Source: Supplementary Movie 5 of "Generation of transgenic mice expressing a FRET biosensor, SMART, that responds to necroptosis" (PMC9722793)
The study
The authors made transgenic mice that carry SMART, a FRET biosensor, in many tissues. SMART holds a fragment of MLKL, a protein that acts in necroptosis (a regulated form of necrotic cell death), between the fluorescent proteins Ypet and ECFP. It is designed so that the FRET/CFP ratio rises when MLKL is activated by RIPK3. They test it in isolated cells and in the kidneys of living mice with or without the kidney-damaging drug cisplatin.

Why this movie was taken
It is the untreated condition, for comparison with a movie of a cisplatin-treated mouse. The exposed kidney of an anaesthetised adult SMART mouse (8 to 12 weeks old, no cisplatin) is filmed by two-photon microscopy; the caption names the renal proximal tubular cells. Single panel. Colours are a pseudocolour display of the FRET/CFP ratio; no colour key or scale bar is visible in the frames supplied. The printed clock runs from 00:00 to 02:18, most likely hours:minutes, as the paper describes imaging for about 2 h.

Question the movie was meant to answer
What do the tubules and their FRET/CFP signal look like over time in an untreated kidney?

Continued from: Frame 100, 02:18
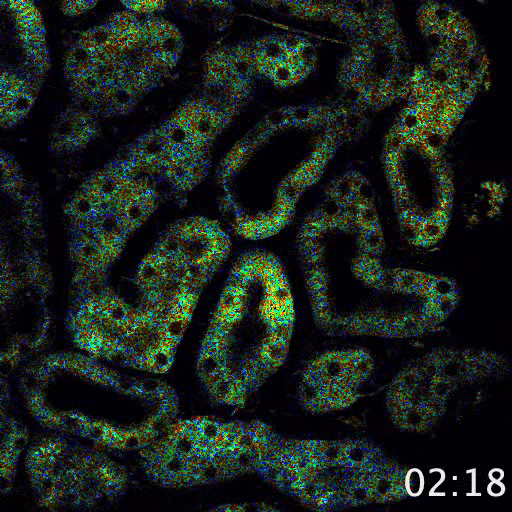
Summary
The kidney cortex keeps a single-layered tubule epithelium working around urine-carrying lumens, and SMART reports whether RIPK3 is activating MLKL in its cells. In necroptosis, known from other work, activated MLKL ruptures the plasma membrane (PMC6203740). Here, without cisplatin, the cells show no sign of that outcome from 00:00 to 02:18. They keep their cytoplasmic sensor, their dark nuclei and their places in the tubule wall. Open lumens stay open, and several end about 5 to 11% larger in area, consistent with maintained filtration (flow itself is unlabelled).

The tissue holds still to within half a pixel and shows no general change of focus. The FRET/CFP ratio varies finely within cells, mostly photon noise. The bend and one wall of the oval tubule stay relatively high throughout, with steady averages; their ups and downs do not persist from one time point to the next. The clearest real change is outside the epithelium's signal: bright material beside the bend withdraws by about 00:12 to 00:28, refills the gap from 00:34, is largest near 01:00, withdraws by about 01:20 and returns from 02:08.

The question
In this untreated kidney, the tubules keep their structure for over two hours, and their FRET/CFP signal shows no sustained, tubule-wide rise. Frames 00:00, 00:24, 00:44, 01:34 and 02:18 show the same cells around the same open lumens. For the signal, no patch of tubule gains as much as 0.1 on the display's low-to-high scale (0 to 1) between the first and last 20 or so minutes. The companion cisplatin movie, read the same way, shows about one patch in six gaining more than that, including a region that climbs from about 0.6 to 0.8. This supports the assumed direction of the display and shows that a local rise could be seen. The colour scale is not calibrated, so small changes cannot be excluded, and this is one field in one mouse.

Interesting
1. The bend and one wall of the oval tubule read higher throughout without visible injury. Cells there could differ in segment, sensor level, autofluorescence or basal RIPK3 signalling; the wall is also partly saturated. The pattern is certain, its cause is not. Segment markers, a non-responding sensor, RIPK3-deficient SMART mice and phospho-MLKL staining of the same field would test it.

2. The material that fills, leaves and refills the junction beside the bend covers about one cell's area and at times sends out a thin process. It may be a mononuclear phagocyte, whose dendrites constantly move between tubules in other healthy mouse kidneys (PMC6916672), or a tubule edge moving locally. I am confident of the movement, not of the identity. Macrophage markers and depth stacks would decide.

3. A ragged, nucleus-poor clump beside the ring persists throughout, and its ratio rises from about 0.62 to 0.7 as its fluorescence fades by about 15%. Uneven bleaching or autofluorescent debris seems likelier than MLKL activation. Sensor-negative littermates would help.

4. Small bodies and strands appear for one or two time points in the spaces between tubules, for example at 00:10, 01:04, 01:26, 02:10 to 02:12 and 02:16. Passing blood cells or debris seem likelier than shed blebs, with low confidence. Faster imaging with labelled vessels and leukocytes and a membrane-integrity dye would separate these.

